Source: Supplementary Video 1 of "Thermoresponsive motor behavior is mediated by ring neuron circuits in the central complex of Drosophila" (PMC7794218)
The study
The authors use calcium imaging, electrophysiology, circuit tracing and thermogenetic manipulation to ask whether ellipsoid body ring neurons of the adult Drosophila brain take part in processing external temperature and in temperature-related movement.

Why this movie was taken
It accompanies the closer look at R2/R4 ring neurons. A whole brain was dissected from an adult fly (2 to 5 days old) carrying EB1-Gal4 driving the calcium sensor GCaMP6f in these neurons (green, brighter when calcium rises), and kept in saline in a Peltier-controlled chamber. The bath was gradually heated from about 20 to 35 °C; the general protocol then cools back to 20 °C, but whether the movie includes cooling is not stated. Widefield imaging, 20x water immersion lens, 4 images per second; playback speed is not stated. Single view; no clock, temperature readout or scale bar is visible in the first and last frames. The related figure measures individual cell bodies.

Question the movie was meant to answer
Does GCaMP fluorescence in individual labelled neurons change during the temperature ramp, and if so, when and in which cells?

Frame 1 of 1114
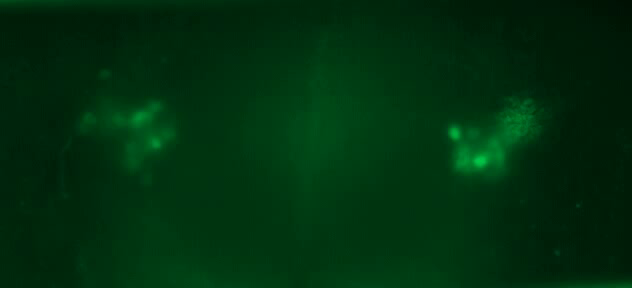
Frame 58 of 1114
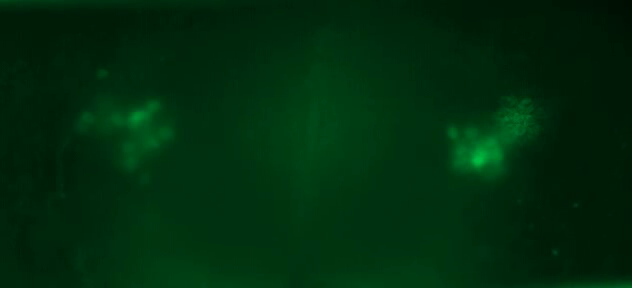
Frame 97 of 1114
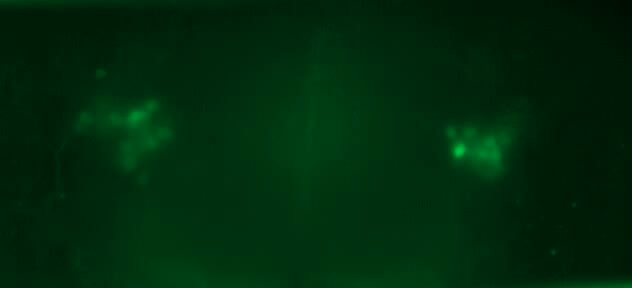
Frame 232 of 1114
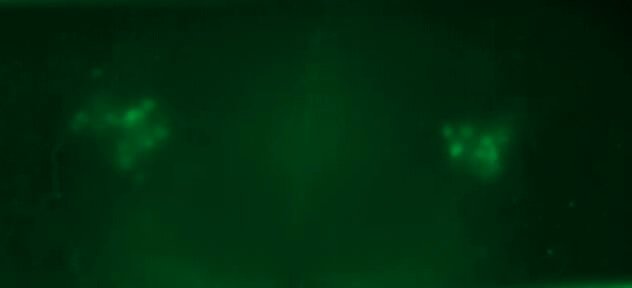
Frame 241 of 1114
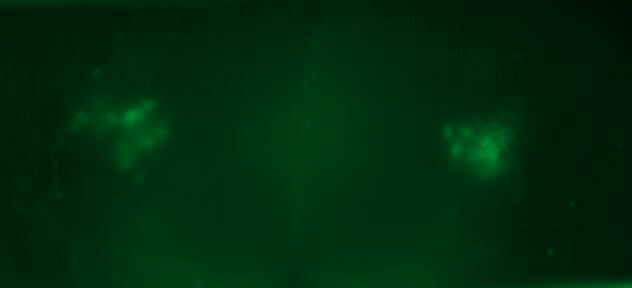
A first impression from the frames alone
The opening set of active sources returns about 150 s later at the same sites. At frames 1-64 the lower-central soma, the medial-lower fill and the textured patch are all bright. By frame 96 all three are dim. After allowing for tissue drift, a soma at about the same site relighted at frames 605-610, the medial-lower fill followed about 2 s later and the patch was back by about frame 611 (seen; times assume 4 frames per second). Other neighbours stayed low, and the isolated medial-edge soma, bright at frame 1, did not join. One repeat could be chance. A repeated order of soma, then fill, then patch would suggest a fixed functional subgroup of ring neurons with shared input or coupling, not independent bursters (inference). The patch later flashes without this soma, so any link is loose. The notes describe both episodes but do not connect them.

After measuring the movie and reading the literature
Three early-glowing sites light up again later
In one heated fly brain, three neuron-sized spots that were glowing when the film began went dark and, about two minutes later, were the first three on that side to glow again, but a fourth early spot and the other side of the brain did not follow this rule, so it may be chance.

What speaks against a rule comes first. Four right-side sources are bright when this movie of R2/R4 ring neurons opens. Three lead the later heat response; the fourth, the medial-edge soma, comes 12th of 13. Ranking all four gives p=0.074. On the left, the brightest opening source relights only at frame 645, after six of nine measured sites. Among the six right-side sources active in both phases, order does not agree (Kendall 0.26, p=0.50).

The narrower observation is real. After correcting about 12-14 pixels of drift, the lower-central soma, the diffuse area beside it and the textured patch return within about 2 pixels of their first positions, with spatial correlations of 0.87-0.95. The patch texture matches too. All three are near baseline at frame 121 and relight at 595, 605 and 611. At 4 frames per second the shared silence lasts about 130 s. A blind list of brightenings shows that these are the first three right-side sources of the main response; the post hoc chance that all three come from the initial four is 0.014.

A repeated order of lighting cannot be claimed, because all three are already on at frame 1. They switch off in the same order twice, a one-in-six coincidence.

Coupling was tested in two ways. Onsets after frame 635 coincide no more than in circularly shifted traces, and detrended traces from 680 to 900 do not correlate among the three, though the same test detects an artificial delayed copy. The strong whole-movie correlations reflect two shared slow waves. Events are few, so weak coupling is not excluded.

My preferred account, held at about 40%, is that cells differ lastingly in excitability or thermal threshold. Chance is about as likely. Neither threshold nor temperature was measured, and a response to switching on the light is possible. The silence between phases needs something more, perhaps block or inhibition; that is untested. The wide sources are probably defocused and may each contain several cells.

The paper reports sparse activity from about 23 C, a dip, then a spike near 30 C, with staggered cells. Fig 3B shows no early episode; Figs 2D, 5B and S3 show averages. Cell identity across the two phases is not reported in what I read. Recruitment by excitability is known in fly leg motor neurons.

What remains is three recurring sites on one side of one brain. Repeated ramps in the same brain would settle it.

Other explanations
1. Chance overlap of independent bursters (about 40%). For: fair rank test p=0.074, E is late, left side contradicts. Against: exact return of three sites as the first three; post hoc p=0.014.
2. Coupled or co-driven subgroup S-F-P, the first reader's idea (about 12%). Needed test: joint onsets above circular shifts. It came out negative: onsets after 635 S-F p=0.19, S-P 0.15, F-P 0.60; detrended 680-900 S-P r=0.17 p=0.12, S-F -0.02, F-P -0.04, while an artificial noisy delayed copy was detected (r 0.29, p 0). For: whole-movie r 0.84-0.91 and S-P 0.71 after 635, explained by shared slow decline; off order F, S, P is the same twice, 1 in 6 by chance. S-B correlate (r 0.50), but they are about 10 px apart and their templates overlap. Few events, so weak coupling is not excluded.
3. Artefact, or opening activity evoked by light-on or mounting (about 8%). Drift, splice and repeated frames are unlikely; light-on is not excluded, as no pre-ramp period is shown.
F and P are probably defocused (about 23 and 36 px vs 13-18 px) and could each be more than one cell.

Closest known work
Nearest opened: PMC7794218 (source, opened): same cells, two phases, staggered onsets; left over as new is only that three individual sites on one side recur and lead.
PMC7347388 (opened in passages): fly leg motor neurons fire in order from slow to fast along an excitability gradient, with occasional violations blamed on inhibition; same principle, different cells and drive.
PMC3689151 (not opened, abstract opening): repeated spike sequences in CA3; faster, other animal.
PMC9899086, PMC9048027 (not opened): ring-neuron sleep roles and drug-evoked calcium; openings do not mention repeated single-cell heat recruitment. Seven searches found nothing closer.

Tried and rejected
Different cells after registration: rejected. Splice or repeated frames: none found. Fast coupling of S, F and P: no evidence in two tests. A general rule that early-active cells lead: not upheld for all four right sources (p=0.074) nor on the left. Preserved order among sources active in both phases: not upheld (Kendall 0.26, p=0.50). Repeated ON order: cannot be tested. U1, P2, V and W are uncertain unmixed sources.

